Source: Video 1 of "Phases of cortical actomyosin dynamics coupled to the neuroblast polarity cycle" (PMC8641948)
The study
The authors film neuroblasts (asymmetrically dividing neural stem cells) in brain explants from third-instar Drosophila larvae. They image the full cell volume rapidly to ask how the actin cytoskeleton behaves at the cell cortex during the division cycle, and how this relates to the polarity protein aPKC.

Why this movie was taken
It is the basic description of actin in an untreated neuroblast, filmed from interphase into mitosis. The only marker is mRuby-LifeAct (greyscale, brighter where there is more F-actin), driven by insc-GAL4/UAS, which is expressed in neuroblasts and their progeny, so neighbouring cells are also bright. Single panel; each frame is a maximum intensity projection of the front hemisphere of the cell, from spinning disk sections 0.5 µm apart (about 40 sections through the whole cell), about 10 s between time points. The printed clock (mm:ss) is relative to nuclear envelope breakdown, from -21:50 to 13:00. Scale bar 5 µm. The apical and basal sides are not labelled in the frames shown.

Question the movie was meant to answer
Where is F-actin at the neuroblast cortex, and does its distribution change over the division cycle?

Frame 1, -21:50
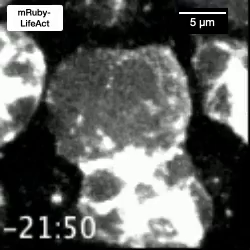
The large cell in the centre is a neuroblast, about 15 µm across, touching a cluster of much smaller cells that are probably its earlier progeny. In other work, a larval neuroblast divides repeatedly and unequally: in mitosis aPKC gathers at the apical cortex, fate determinants are confined to the basal cortex, and the small basal daughter goes on to make neurons or glia while the large one remains a stem cell. Actin filaments under the membrane give the cortex its mechanics and are needed for normal aPKC polarization [PMC6524966]. LifeAct therefore lets the movie ask whether this network is uniform or is itself reorganized as the cell enters mitosis.

Nearly 22 minutes before nuclear envelope breakdown, the neuroblast is in interphase and its F-actin is sparse and patchy. Scattered puncta and short clumps dot a dim surface, richer along one flank and near the progeny, with no continuous cap at the pole opposite them. A smoother, darker area near that pole is probably actin-poor cortex, since the projection shows the near surface of the cell. The progeny cluster probably marks the basal side, since daughters usually stay where they were born. Its intense signal comes from tightly packed cortices and perhaps higher reporter levels, and is saturated, so it cannot be compared with the neuroblast's.

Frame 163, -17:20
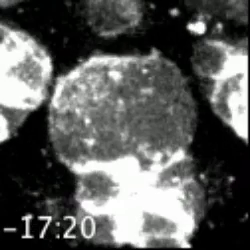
The neuroblast is still in interphase, and waves of F-actin repeatedly cross its cortex, each lighting any one place for only about half a minute. The first leaves the flank that was richer at the start, rounds the pole away from the progeny by about -21:20 and reaches the opposite flank by -20:50. F-actin is back on the first flank by -20:10, and the cortex is largely dim by -19:40. Another wave then runs from the opposite flank at -18:40 to the first by -18:10, faint where it crosses the middle, and a stronger one starts on the opposite flank at -17:30. By -17:20 this last wave has become dense mesh with a bright rim and is spreading onto the pole.

The patches take roughly 30 to 50 s to pass between flanks, or some 0.2 to 0.4 µm/s, while small puncta near the pole stay where they are. That fits filaments assembling at a moving front and disassembling quickly behind it, rather than the whole cortex being carried along; contraction could add to it, but myosin is unlabelled.

The waves set out from either flank, so the interphase cortex shows no fixed direction and no stable polar cap so far.

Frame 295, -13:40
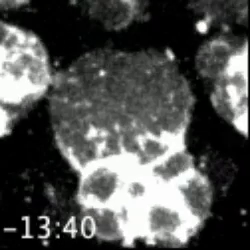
The interphase neuroblast keeps sending F-actin waves across its cortex about every 70 to 100 s, and their direction reverses. The wave present at -17:20 passes over the pole at about -17:10 and reaches the other flank by -16:50, leaving the cortex mostly dim at -16:10. The next starts on the same side as before, brightens the rim, flanks and pole by -15:30 and is gone by -15:00. The one after it begins on the other flank at about -14:30, fills nearly the whole visible surface with mesh within some 20 s and has faded by -13:40. Because the mesh recovers each time, bleaching cannot explain the losses.

A few small puncta near the pole away from the progeny stay in place through several waves, so they turn over more slowly than the mesh. In frog and starfish cells, excitable Rho signalling drives travelling actin waves, with fast positive feedback at the front and delayed inhibition behind it [PMC9206115]; a similar circuit could act here, although Rho is not labelled.

Clumps and branches beside the progeny persist throughout, but they could belong to the neuroblast or to progeny overlapping it. No lasting cap has formed at the opposite pole.

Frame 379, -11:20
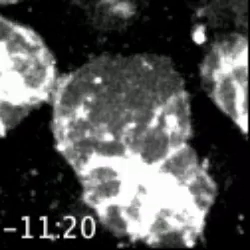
The interphase neuroblast continues its waves, and its F-actin now alternates between the two halves of the cell. Mesh builds from -13:20 and by -13:00 covers both flanks and much of the pole away from the progeny. By -12:40 to -12:10 that pole has dimmed while the progeny-side half is speckled with mesh. The pole regains mesh and a bright rim at -11:50, then loses them by -11:20, leaving patches on both flanks and near the progeny.

The first pulse brightens the pole some 10 s before the middle of the surface, as expected of a front passing from the pole toward the progeny, but the second lights the pole and both flanks almost together, so separate sites can also fire at once. The pole peaks about 70 s apart, in step with the earlier rhythm. Its brief enrichment still shows no stable polarity.

One punctum near the pole lasts throughout, supporting slower turnover there. The progeny-side clumps persist only as a population: their shapes change within 20 to 30 s, so some are probably dynamic neuroblast actin, though overlapping progeny may contribute.

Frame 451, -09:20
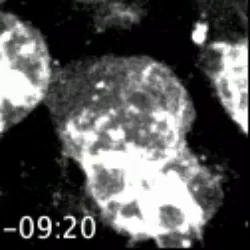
The interphase neuroblast keeps pulsing, and its cortex now also changes shape as F-actin is redistributed. A wave brightens one flank at -10:40, crosses the pole away from the progeny by about -10:30 and reaches the other flank by -10:10. The pole is largely dim again at -10:00, and mesh returns from -09:40, mostly on the flank that brightened first. The pole peaks about 80 s and then 60 s apart, so the pulses are only roughly regular.

By -09:20 the neuroblast has narrowed beside the progeny, where F-actin is dense, while its dim opposite flank bulges toward the neighbouring cell. Actomyosin contraction probably draws in the actin-rich region and lets weaker cortex swell, although myosin is not labelled and neighbours may also push.

The progeny-side clumps thicken into branched structures and one ring-like patch. The ring opens within about half a minute, whereas the branched clump on the other flank lasts through the interval while changing shape, so both are probably dynamic neuroblast actin with different lifetimes. The polar punctum still persists, and no stable cap has formed.

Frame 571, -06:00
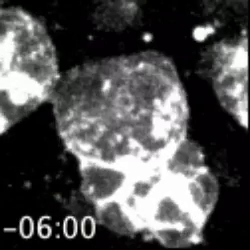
The neuroblast is still pulsing six minutes before nuclear envelope breakdown, but its strongest F-actin now builds on the flanks and progeny-side half, leaving the pole away from the progeny comparatively poor. That pole gains only thin mesh and rim at -08:20 and is dim again by -07:40. One flank holds a bright clump from -08:50 to about -07:10, which then breaks up. The other flank pulses at -08:00, -07:00 and -06:00, and each time it clears less completely than before, so that by -06:00 a dense patch has built up there. Repeated assembly therefore outpaces disassembly on this flank; actomyosin contraction could help to gather the filaments.

The bulge toward the neighbouring cell recedes by -08:50 as its rim regains F-actin, supporting the idea that actin-poor cortex swells and recovers with its network. A dim shoulder now swells at the pole, above the dense patch.

Two polar puncta persist as the mesh comes and goes. Faint mesh returns to the pole at -06:00, but there is no polar cap, so actin has not yet visibly polarized for mitosis.

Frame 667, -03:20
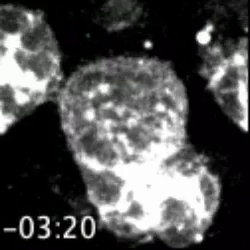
Three minutes before nuclear envelope breakdown, the neuroblast is still pulsing, but it is becoming rounder and its pulses now spread over the whole visible cortex almost at once. The dense flank patch is still compact at -05:40 and fragments by -05:10 while the pole away from the progeny is dim. A pulse at about -04:40 rebuilds it along with streaky mesh across the polar half. By -04:20 the pole has dimmed again while the progeny-side half keeps its mesh.

At -03:50 a thin rim encloses the pole and both flanks, and at about -03:30 pole, flanks and middle all brighten within some 15 s of one another, faster than most earlier waves crossed the cell. Assembly is probably being triggered across the cortex together. By -03:20 the polar shoulder and the corner drawn toward the neighbouring cell have smoothed into a dome. Rising, more uniform cortical tension as the cell approaches mitosis probably drives this rounding, although earlier shape changes were reversible.

Short clumps now crowd the middle of the surface and the progeny side, and the polar puncta persist. The pole has only fine mesh, so no cap has formed.

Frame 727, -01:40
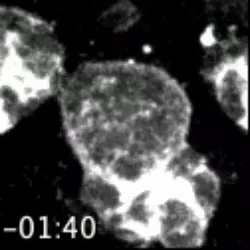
The neuroblast's F-actin stops wandering and starts to move one way: from about -03:30, clumps and streaks across the near surface drift toward the pole away from the progeny, at roughly 0.3 to 0.7 µm/min. The puncta kept their places through the interphase waves, so this is a new, directed movement of the cortex itself, much slower than those waves. In other neuroblasts, membrane features move toward the apical pole in prophase and depend on actin to do so [PMC8174105]; the same movement probably begins here, with myosin contraction a likely but unlabelled driver.

The pulses weaken but continue beneath it. At -02:30 a bright, nearly continuous rim encloses the pole and both flanks and the cell is almost circular; the rim then weakens by -01:40 while the pole flattens slightly on one side, so rounding is not yet locked in. The clumps that crowded the middle and the progeny side thin out from -03:10, leaving finer mesh with some coarse streaks.

A small, dark rounded area beside the progeny stays from -02:30 onward. It could be actin-poor neuroblast cortex or an overlapping daughter. The polar half is not yet richer than the middle of the surface, so there is still no cap.

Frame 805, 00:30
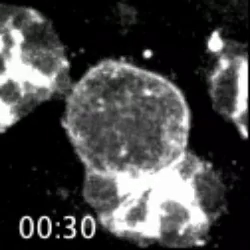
The neuroblast passes nuclear envelope breakdown (the clock's zero; the envelope is not labelled) as its F-actin keeps moving toward the pole away from the progeny within a nearly continuous rim. A pulse brightens the flank at about -01:10, then the swings become small and the rim no longer disappears. Coarse clumps on the polar half and one flank shift poleward and loosen by -00:20, when the cell is nearly circular and its border with the progeny has smoothed. In other cells, Ect2 leaves the nucleus in prophase and activates Rho, giving a stiff, rounded cortex [PMC3763371]; that probably happens here, although neither Rho nor myosin is visible.

The polar half gains F-actin relative to the middle of the surface, from slightly poorer at -01:40 to slightly richer at 00:30. This fits directed movement gathering filaments, though local assembly could add to it; it is an early bias, not yet a cap. Local remodelling continues too: at 00:10 a dense patch lies on one flank near the progeny, and by 00:30 it is more diffuse. The slightly peaked pole suggests that tension is still uneven.

The dark area beside the progeny blends into the surrounding mesh by -00:20, favouring actin-poor neuroblast cortex over an overlapping daughter.

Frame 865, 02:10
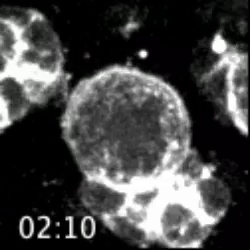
Soon after nuclear envelope breakdown, the neuroblast gathers its cortical F-actin toward the pole away from the progeny. Mesh and puncta keep drifting poleward: the polar band brightens by roughly a quarter while the middle of the surface loses about a third, so that by 02:10 a broad band around the pole and upper flanks is about twice as bright as the centre. Edge-on cortex exaggerates the contrast, but the same two regions were nearly equal at 00:30, so the change is real. In other neuroblasts, aPKC patches move to the apical pole and coalesce into a cap at about this time, and this needs actin [PMC6524966]; the F-actin here moves in the same sense, although aPKC is not labelled.

The rim encloses the pole and both flanks throughout, so the large pulses have given way to sustained movement within a lasting network. Enrichment is not confined to the pole: clumps on one flank change shape yet last the whole interval, and streaks remain near the progeny, whose saturated border hides the cortex there.

The peaked pole smooths into a dome and the border with the progeny becomes convex, as expected if rising tension and pressure round the cell, although slight tissue movement may contribute.

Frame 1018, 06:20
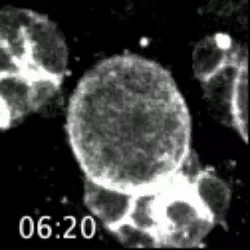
The neuroblast, now several minutes into mitosis, holds a polar enrichment of F-actin and then releases it as the cell begins to lengthen along its pole-to-progeny axis. The polar band stays about twice as bright as the middle of the surface until about 04:00, while mesh still drifts poleward. Short spikes project from the pole from about 02:20, resembling the Arp2/3-dependent protrusions of the apical cortex in other metaphase neuroblasts [PMC10331462]. The rim never disappears, and the last coarse clumps on the progeny-side flank shrink from 03:30 and are mostly gone by 05:00, so the large interphase pulses have stopped.

From about 04:30 the pole moves outward, and by 06:20 the cell is some 1.5 µm longer and 1 µm narrower than at 03:50. The poleward drift fades over the same time and the enrichment declines, until polar band and middle are almost equal at 06:20, with a thinner rim at the pole and a stronger one along the flanks toward the progeny. In other work, neuroblasts lose myosin from the apical cortex about 20 s after anaphase onset, letting it expand [PMC5680339]. The late lengthening may approach that point, although chromosomes and myosin are unlabelled and no furrow is visible.

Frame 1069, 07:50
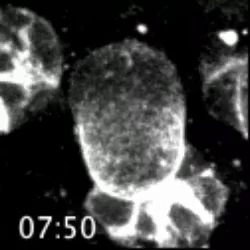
The neuroblast now breaks its actin symmetry along the division axis: F-actin clears from the pole away from the progeny while that pole swells outward. Clearing starts at the pole itself at about 06:40, and by 07:00 its cortex has lost over a third of its signal. From 07:10 the upper flanks follow, and by 07:50 almost the whole polar half has lost its strong rim, with a fairly clear boundary to the dense mesh and thick rim of the progeny-side half, which has brightened meanwhile.

The cell lengthens by roughly an eighth, mostly at the depleted pole, while its actin-rich half narrows. Softer cortex probably yields to pressure generated by contraction elsewhere, as in anaphase neuroblasts, where myosin leaves the apical cortex first and flows basally [PMC5680339]. This supports the pole being apical. Loss that begins at the pole and spreads toward the progeny, with mesh now drifting the same way, fits a cortical flow that reverses the earlier poleward movement, but local disassembly could contribute; stretching alone seems too small to explain the loss. No clear furrow has formed, although the outline steps inward slightly at the boundary on one flank.

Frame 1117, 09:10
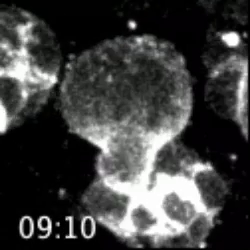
The neuroblast has begun cytokinesis and is dividing unequally: a furrow cuts in on the progeny side, separating a large, actin-poor lobe from a small bud. From 08:00 the actin-rich half tapers; by 08:30 both flanks have concave shoulders, and by 09:10 the neck is about half the cell's former width there. F-actin is densest along these shoulders and the neck, as expected where Rho drives a contractile ring, although neither Rho nor myosin is labelled. Meanwhile the edge of the actin-rich zone shifts toward the progeny and puncta on the large lobe drift the same way, which fits cortical flow into the furrow, with local disassembly still possible.

The large lobe widens into a near sphere, probably because the constricting basal half pushes cytoplasm into its softer cortex. Its pole regains puncta and small patches, so actin is starting to return there. By 09:10 the bud bulges below the furrow on one flank, where its rim has weakened. In other work, myosin clears the basal cortex about a minute after the apical one, letting the smaller daughter expand [PMC5680339]; this may be its start.

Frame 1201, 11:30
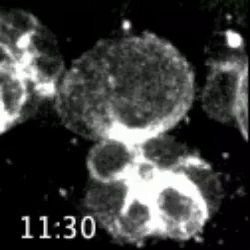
The neuroblast finishes furrow ingression and now appears as two unequal cells, a large actin-poor stem cell and a small daughter. The broad neck collapses between 09:10 and 09:30, leaving dense F-actin around a dark oval at the base of the large cell. The oval shrinks by 09:50 and is almost gone by 10:20, as expected of a contractile ring seen obliquely as it closes, although it could be an actin-poor patch of basal cortex. LifeAct cannot show when the cytoplasmic link is finally cut.

From 10:20 to 11:30 F-actin condenses into a compact plate at the closure site, probably ring remnants plus cortex of the new cell contact. The large cell's free cortex keeps a thin rim, puncta and faint mesh, without large pulses yet. From about 10:30 an inner line marks off a lobe facing the neighbouring cell; it could be a fold in the relaxing cortex or a cell overlapping from behind.

The bud on the flank rounds into a cell about 5 µm across and regains a distinct rim by 11:30, suggesting that its cortex is rebuilding. It is probably the new daughter; the cell beside it was already there.

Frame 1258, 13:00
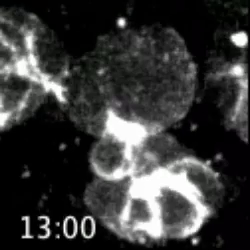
The newly divided neuroblast is relaxing its mitotic cortex: F-actin falls over its free surface and becomes concentrated at the contact left by division. The band running from the closure site up one flank fades by about 12:30, and the rim thins to a faint, uneven line, while scattered puncta and weak mesh remain. The free surface loses about a third of its signal, but a neighbouring cell also dims by about a fifth, so bleaching or a focus shift may account for part of the loss. The lobe facing the neighbouring cell grows dimmer and a notch deepens beside it, so the cell loses its smooth, round outline. Falling cortical tension on mitotic exit probably allows this, although an overlapping cell could contribute to the lobe.

The plate becomes more compact and, from 12:30, extends as a strand along the small daughter's inner side. This fits ring remnants being remodelled into cell contacts, but LifeAct cannot separate them. The daughter keeps its size and rim, while its older neighbours shift and their outlines sharpen.

The strong interphase pulses have not returned by the movie's end. Cortical actin has thus passed from travelling pulses to sustained movement toward the pole away from the progeny, then to loss from that pole and enrichment at the furrow.

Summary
The neuroblast moves its cortical F-actin in a different way at each cell-cycle stage, probably changing where its surface is stiff and where it can yield. In interphase (-21:50 to about -03:30), waves of F-actin cross the cortex about every 80 s, each lasting about half a minute in one place and starting from either flank, while the cell changes shape. From about -03:30 the pulses weaken, the cell rounds up, and clumps and mesh drift steadily toward the pole away from the progeny, at roughly 0.3 to 0.7 µm/min. By 02:10 the polar band is about twice as bright as the middle of the surface, within a continuous rim, and it stays so until about 04:00.

The cell then lengthens. From about 06:40 F-actin clears from that pole, probably the apical one, which swells; by 07:50 the whole polar half is depleted and mesh drifts toward the progeny instead. F-actin concentrates at a furrow there, which pinches off a small daughter between 08:30 and about 10:20. By 13:00 the neuroblast's free cortex is dim and an actin-rich plate marks the division site.

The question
The neuroblast's cortical F-actin clearly changes over the cycle: travelling, unoriented pulses in interphase (-17:20, -14:20), sustained movement toward one pole from shortly before nuclear envelope breakdown (-03:30 to about 04:00), enrichment there (about 02:10), loss from that half (07:50), then enrichment at the furrow (09:10) and division site (13:00).

The movie answers where and when, within limits. Projection exaggerates the edge and the progeny border saturates, so the basal cortex cannot be measured. The pole is inferred from daughter position, only the front hemisphere is shown, and this is one cell. In another neuroblast filmed for the same study, aPKC forms a cap at the pole toward which F-actin moves and from which it later clears. In this movie neither aPKC nor myosin is labelled and actin is not perturbed, so it cannot itself link actin to polarity.

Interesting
1. Small puncta near the probable apical pole stay in place through several interphase waves, then join the poleward movement. They could be endocytic or adhesive sites, or the actin-associated membrane domains described in other neuroblasts [PMC8174105]. Their persistence is fairly clear; their identity is a guess. Co-imaging with clathrin, cadherin and membrane markers, plus photobleaching, would test this.

2. The interphase cortex bulges where F-actin is poor (-09:20) and recedes as its rim recovers (-08:50). Pulses may locally set cortical stiffness. I am moderately sure of the association, though neighbours could push. Imaging myosin and membrane, with laser cuts or Rho-kinase inhibition, would test it.

3. Fast waves without fixed direction give way within about a minute to a slow movement with one direction, and this reverses at about 07:00, when clearing starts at the pole and spreads toward the progeny. The order is fairly certain; whether one actomyosin system drives all three, and how far local disassembly helps, is unknown. Tracking photoconverted actin and single-molecule speckles, with myosin inhibited, would separate these.

